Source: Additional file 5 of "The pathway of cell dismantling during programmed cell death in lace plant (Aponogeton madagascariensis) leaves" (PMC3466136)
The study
Leaves of the aquatic lace plant form holes by developmental programmed cell death (PCD). Death starts in the centre of each areole (the area between veins) and spreads outwards, stopping four to five cells from the veins. The authors use live imaging, staining and electron microscopy to follow organelles in these cells.

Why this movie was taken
It is a short-term, high-magnification recording of late-PCD cells, the central cells of an areole in a "window" stage leaf, generally already cleared of pigment. The plants are untreated and grown in sterile culture; leaves are mounted in water. Imaging is transmitted light with DIC optics on a compound microscope. No stain is described, so colours are not markers. Single panel; arrows and text added by the authors point out the nucleus, tonoplast (vacuole membrane) and PM (plasma membrane). Playback is about 200 times real speed; there is no clock or scale bar in the frames shown.

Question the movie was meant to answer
What happens to the vacuole, nucleus and membranes of late-PCD cells, in what order and how quickly?

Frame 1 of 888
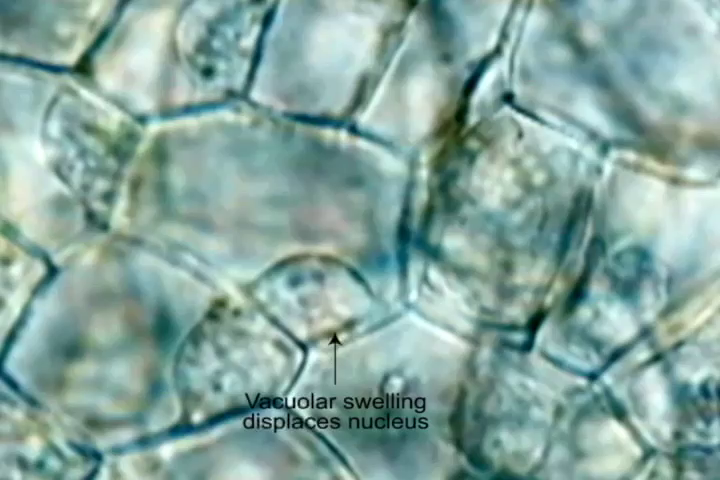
These are the central cells of a lace plant areole, in the last stage of a death programme that will open a hole in the leaf. In a living leaf cell, a large vacuole holds water, ions and hydrolytic enzymes behind the tonoplast and, by pressing outwards, keeps the cell turgid; cytoplasm and nucleus occupy a thin layer between tonoplast and plasma membrane. In vacuolar plant cell death generally, tonoplast rupture releases those enzymes into the cytoplasm, so the movie asks when this membrane fails and how the nucleus and plasma membrane follow.

Most cells here still seem to have an intact vacuole. Clear sap fills much of each cell, while granular cytoplasm, probably including the nucleus, is confined to dome-shaped pockets against the wall, each with a smooth, curved edge that is probably the tonoplast. The authors attribute the marked nucleus's position to vacuolar swelling; one frame shows the position but not the swelling. The cells have little green pigment, consistent with chloroplasts largely lost. The cell in the close-up differs: granular material spreads across its interior and clear gaps lie inside its corners, so its protoplast may already have collapsed and retracted, ahead of its neighbours. The walls still outline every cell, so dismantling is so far internal.

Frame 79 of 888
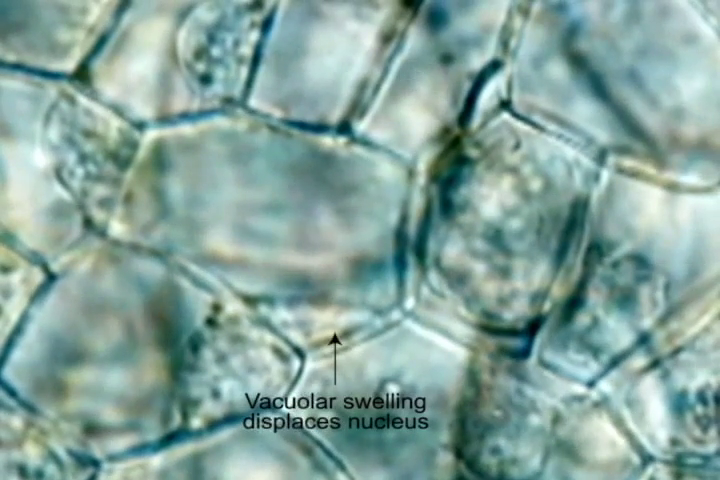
The vacuole of the large central cell is pushing its cytoplasm and nucleus back against the wall. The dome marked as holding the nucleus sinks steadily until only a thin wedge remains in the cell's corner, and clear vacuolar space takes its place. This supports the authors' swelling interpretation, which the first frame alone could not. The vacuole probably draws in water osmotically, although a pocket losing its own volume would flatten too, and cytoplasm may also have spread out of the focal plane.

The dome's edge lowers gradually rather than snapping, so the tonoplast has probably not ruptured. At a typical playback rate this would take roughly ten minutes of real time.

Pockets in the cells above and to the left keep their shape, so each cell runs on its own schedule. In the adjacent cell below, the pocket edge blurs, which could be membrane movement or focus. The protoplast of the granular cell beside the central one now has a clearer rounded outline inside its walls, strengthening the case that it had already retracted.

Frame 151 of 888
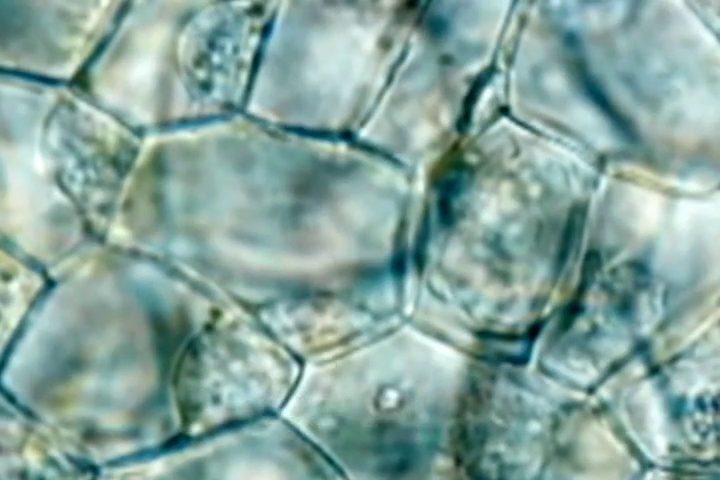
The central cell's vacuole no longer presses its cytoplasm steadily into the corner. The wedge stays thin and flat-edged at first, then in the second half of the interval granular material rises past that edge, and the pocket ends thicker, with an uneven border. The displacement is therefore not simply one-way, as my last note implied. The swollen vacuole may be losing pressure or changing shape, letting cytoplasm, perhaps with the nucleus, spread back. A weakening tonoplast could do this, but the vacuole stays clear and nothing collapses suddenly, so rupture is not shown.

In the adjacent cell below and to the left, the blurred pocket edge sharpens into a smooth dome, consistent with a tonoplast still intact there. Because this happens over the same period, a slight focus or depth change could explain part of both events, although the pockets above and to the left stay equally sharp and hold their shape. The granular cell remains retracted from its walls, with little further change.

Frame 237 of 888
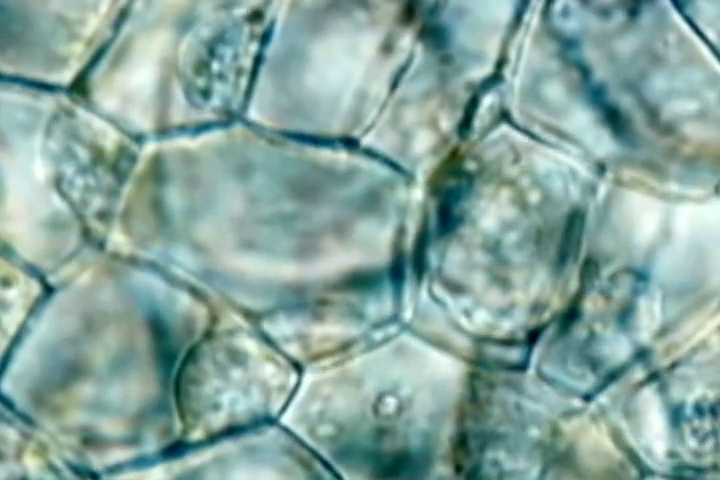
The tonoplasts of most cells still appear to hold, and dismantling has slowed to small adjustments. In the central cell, the cytoplasm that had spread back stops advancing. Its granular material gradually becomes less distinct and lies mostly along the lower wall, with the vacuole still clear above it. The earlier rebound therefore does not look like the start of tonoplast rupture. Slow redistribution of cytoplasm, or movement of granules through the focal plane, would fit better.

The granular neighbour changes most: the lower edge of its retracted protoplast becomes rounder and crisper, with a beaded rim set off from the wall. This edge is probably the plasma membrane, perhaps with material collecting beneath it. Further slight contraction is possible, but a small focus change could also sharpen it.

The smooth domes of cytoplasm in the surrounding cells persist, though granules inside them shift, by streaming or passive motion. Intact and retracted cells thus remain side by side, so the final collapse is not synchronised across the areole.

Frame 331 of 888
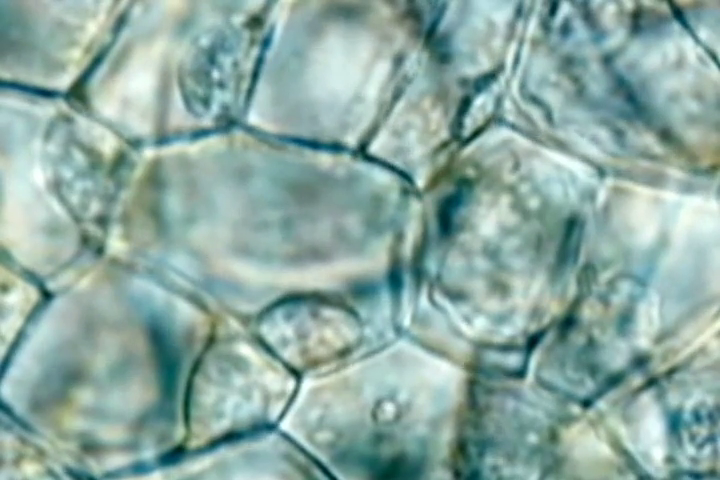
The protoplast of the cell above and to the right of the granular one is leaving its wall. Early in the interval its deeper contents shift within about two minutes and its wall gives slightly inward, suggesting falling turgor. By mid-interval, roughly five minutes later, a thin curved edge, probably the plasma membrane, separates at the cell's corner, then turns wavy as the gap widens. Retraction would follow from lost turgor after tonoplast failure, but no rupture is visible here.

The central cell's pocket responds over the same period. Just after that neighbour's shift, a smooth dome of cytoplasm, probably holding the nucleus, springs back up against the lower wall. It rises for about six minutes by roughly a seventh of the cell's height, then sinks to a low oval. Most of the other cells stay unchanged, so this is real displacement rather than a field-wide focus change. The crisp boundary suggests an intact tonoplast. The dome starts sinking as walls in the small cells just above it also shift. Changing pressure from dying neighbours could therefore be moving the vacuole and its pocket, although this is a coincidence in time, not proof.

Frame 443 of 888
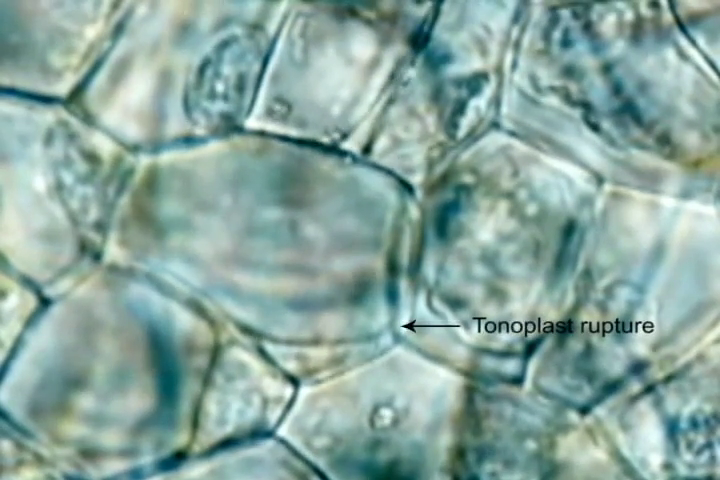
The central cell's vacuole presses its cytoplasm back against the wall once more, and the cell still appears turgid. The low oval pocket, probably holding the nucleus, sinks steadily, mostly in the first half of the interval, and becomes a thin, flat-edged wedge. Meanwhile the upper wall bows slightly outward, by a few percent of the cell's height. Both would fit a swelling vacuole, as the authors propose, although lost back-pressure from collapsing neighbours could also let that wall bulge. The authors then mark tonoplast rupture at the cell's lower corner. Faint beaded material there fades into a smooth boundary, but I cannot see a break, the sap stays clear and the walls remain stretched. Rupture may therefore be small, out of focus or only about to happen; in other vacuolar deaths it releases hydrolases into the cytoplasm.

The protoplast above and to the right of the granular cell retracts much further. Its ragged edge, probably the plasma membrane, leaves a broad clear gap along the wall, opening mostly early and then slowing. This strengthens the reading of true retraction, probably from lost turgor. The central cell's protoplast has not visibly detached.

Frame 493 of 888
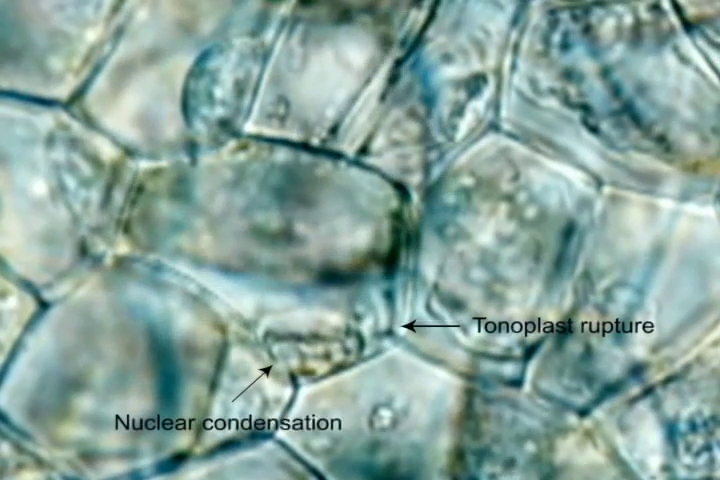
The central cell loses its turgor, the clearest sign so far that its tonoplast has failed. Little changes for the first two or three minutes; then its left, lower and upper walls give way inward together, by about 2 to 8% of the cell's height, and the shared lower-left wall leans into it. The movement is still under way at the end. Cells further off hardly move, so this is a local deflation rather than a focus change, as expected when a ruptured vacuole stops pushing on stretched walls. The rupture itself remains unseen.

As the cell slackens, the smooth edge over the flat pocket breaks into a beaded line. Within a few minutes a compact, granular, sharply outlined body stands against the lower wall, which the authors mark as nuclear condensation. Chromatin compaction and water loss could both contribute, though the nucleus may also have changed depth as the cell flattened.

A dark lower edge also appears across the cell, with a clear gap beneath. It lines up with a bar that passes under the neighbouring cell, so it is probably a wall of the layer beneath showing through the thinning cell. The dome in the cell above and to the left becomes rounder, perhaps pushing towards its slack neighbour.

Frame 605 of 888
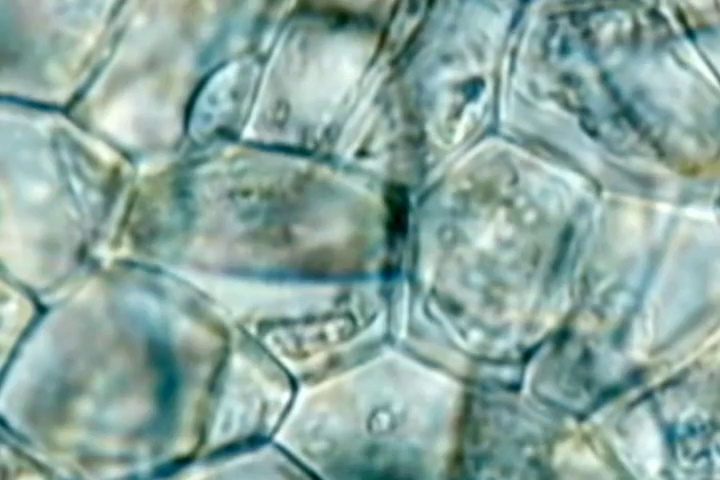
The central cell's protoplast is now shrinking inward from both sides, as expected once a ruptured vacuole can no longer hold turgor. A small cluster of dark granules starts just under the upper wall and drifts steadily towards the cell's middle, spreading into a short row beside the membrane the authors mark as tonoplast. These are probably organelle remnants or cytoplasm carried on that membrane, though I cannot trace the membrane itself continuously.

On the opposite side, the condensed nucleus lifts off the lower wall and moves inward by about a tenth of the cell's height, leaving a clear, widening strip behind it. The walls finish slackening early and then stay put, so this is probably the plasma membrane retracting with the nucleus, beginning here before it becomes obvious elsewhere. Late in the interval a thin edge also starts to part from the upper wall. The straight, dark lower edge straightens early and then stays fixed while the nucleus moves past it at its own pace, which fits a wall in the cell layer beneath.

The granular cell and the retracted protoplast above it barely change, so their collapse appears largely complete.

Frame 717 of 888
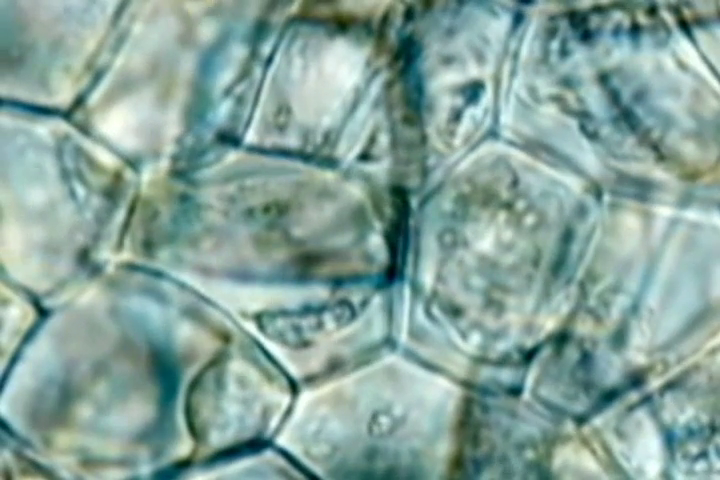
The central cell's plasma membrane is now clearly pulling off its walls, the step the authors mark as PM collapse. A thin curved edge moves away from the upper wall, fastest early in the interval and then more slowly, and a similar pale edge rounds off the upper right corner. The granule cluster lies inside this edge and drifts only slightly, which fits a membrane outside the tonoplast that follows it inward. On the lower side, the nucleus keeps moving away from its wall, until it has travelled about a sixth of the cell's height since it first stood out as a compact body, and the clear strip beneath it widens. The protoplast is therefore shrinking from opposite sides, taking the nucleus with it. Lost turgor after vacuole rupture is the likely cause, while the stiff wall stays put. The nucleus becomes more tapered, with a fine edge trailing towards the right wall.

Neighbours follow their own schedules. The cytoplasmic dome above and to the left flattens to a straight edge against its wall and then loses its outline, while the pocket in the cell below and to the left bulges steadily into a crisp dome. Pressure changes between vacuole and cytoplasm could explain both, though depth may contribute. The granular cell is unchanged.

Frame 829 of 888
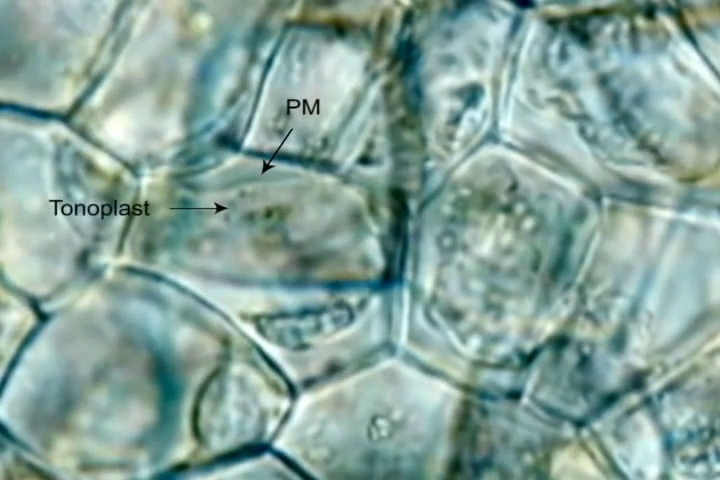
The central cell's protoplast is now shrinking only slowly, with the plasma membrane held off the upper wall as a curved edge and the crescent outside it widening little, if at all. The authors mark the tonoplast deeper inside, beside the granule cluster, so along the upper side the two membranes appear to have withdrawn separately, vacuole membrane first. The cluster stays nearly in place, while a few fine granules become visible between it and the plasma membrane; these may be organelle remnants in leftover cytoplasm, or material coming into focus. With turgor probably gone, little force would remain to drive rapid movement. The nucleus has almost stopped too: it remains one compact body held clear of the lower wall, with no sign of breaking up.

In the cell below and to the left, the pocket stops bulging: its edge draws back towards the wall and rounds into a smaller, nearly circular outline. Its earlier growth was therefore not one-way, and its smooth edge still suggests an intact membrane. The granular cell barely changes.

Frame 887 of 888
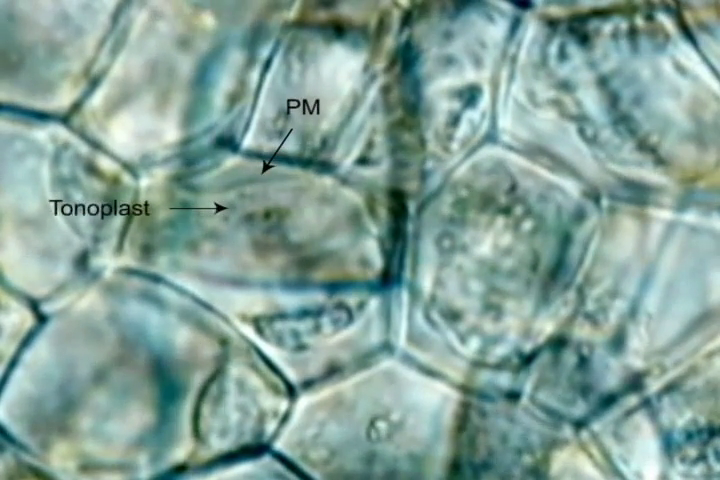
The central cell has settled into a collapsed state, and almost nothing moves over this last interval. Its plasma membrane stays off the upper wall without further widening of the crescent, the nucleus stays clear of the lower wall, and the granule row beside the marked tonoplast holds its place. That fits a cell whose turgor is spent, leaving little force to drive shrinkage. The nucleus is still one compact body, so condensation has not led to visible fragmentation, and the walls still stand, so no hole has opened here.

In this cell, the authors' marks give the order as tonoplast rupture, nuclear condensation, then plasma membrane collapse, spanning roughly half an hour at typical playback. The break in the tonoplast was never directly visible, but the sudden slackening of the walls a few minutes after the rupture mark dates the loss of turgor independently. The compact nucleus appeared during that slackening, and the plasma membrane left the walls afterwards.

The smaller pocket in the cell below and to the left keeps its smooth edge, and the granular cell remains unchanged, so neighbours still sit at different stages of the same programme.

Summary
In late-PCD cells of a lace plant areole, the vacuole provides turgor and confines cytoplasm and nucleus to pockets against the wall. Its loss removes that pressure and, as known from other vacuolar deaths, can release hydrolases. There is no clock; 200× playback at an assumed 25–30 frames per second gives about 7–8 s per frame, or 100–120 min in all. In the central cell, the pocket holding the nucleus flattened within about 10 min (frame 79), rose again, most strongly over frames 259–311, then sank until about frame 445, while the upper wall bowed slightly outward. The authors mark tonoplast rupture from about frame 423. From about frame 465 the cell's walls slackened inward within some 6–7 min, and a compact nucleus stood out by frame 493. A granule cluster then drifted inward, the nucleus lifted off the lower wall from about frame 515, and plasma membrane left the upper wall from about frame 575. Movement had nearly stopped by about frame 740. Walls stayed standing and no hole opened. One neighbour had apparently retracted from the start, another retracted from about frame 290, and others kept smooth-edged pockets, so the cells were not synchronised.

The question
Largely, for one cell. The order is nuclear displacement, tonoplast rupture (authors' label), turgor loss with nuclear condensation (465–493), then plasma membrane retraction (from about 515 below and 575 above, nearly complete by 740). Under the assumed rate, retraction begins about 6–7 min after turgor loss starts and is nearly finished after about 30–37 min. The break in the tonoplast is not seen, and the membrane cannot be traced continuously afterwards. However, the inward relaxation is confined to this cell and its immediate borders, so it is not a focus change and is good indirect evidence of vacuole failure. How far the nucleus truly condensed is uncertain, because its depth may have changed as the cell flattened. Swelling as the cause of displacement is supported by the outward-bowed wall but unproven, because the pocket moved both ways and neighbours were collapsing. The neighbour that retracted from about frame 290 first showed a rapid internal shift and a slight wall movement (241–257), consistent with the same order, although no rupture was visible.

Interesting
1. The central cell's pocket sprang up just after one neighbour's internal shift (frame 259) and began sinking as walls in the small cells above it moved (about 313). Dying neighbours may change the pressure on a vacuole that is still intact. The displacement is fairly certain, because most of the field did not change; the coupling is a guess. Tracking many cells, with a tonoplast dye and z-stacks, and laser-puncturing single vacuoles while watching neighbours, would test it.

2. The compact nucleus was not left at the wall: it moved inward by about a sixth of the cell's height (frames 500–740), as the plasma membrane retracted on the opposite side too. It did not visibly fragment. In earlier lace plant work, late-PCD nuclei are already TUNEL-positive (PMC3118178), so DNA may be cut while the nucleus still looks whole. Confidence is high for the movement, low for the DNA state here. DNA and plasma membrane dyes in the same cell would test it.

3. Wall slackening may be a better clock for vacuole failure than the unseen break. It started about 40 frames, some 5 min, after the rupture label appeared. Either the label anticipates the event, or a small leak precedes full loss of turgor. Confidence is moderate for the timing, low for which explanation holds. A vacuole-filling dye imaged together with wall position would separate them.

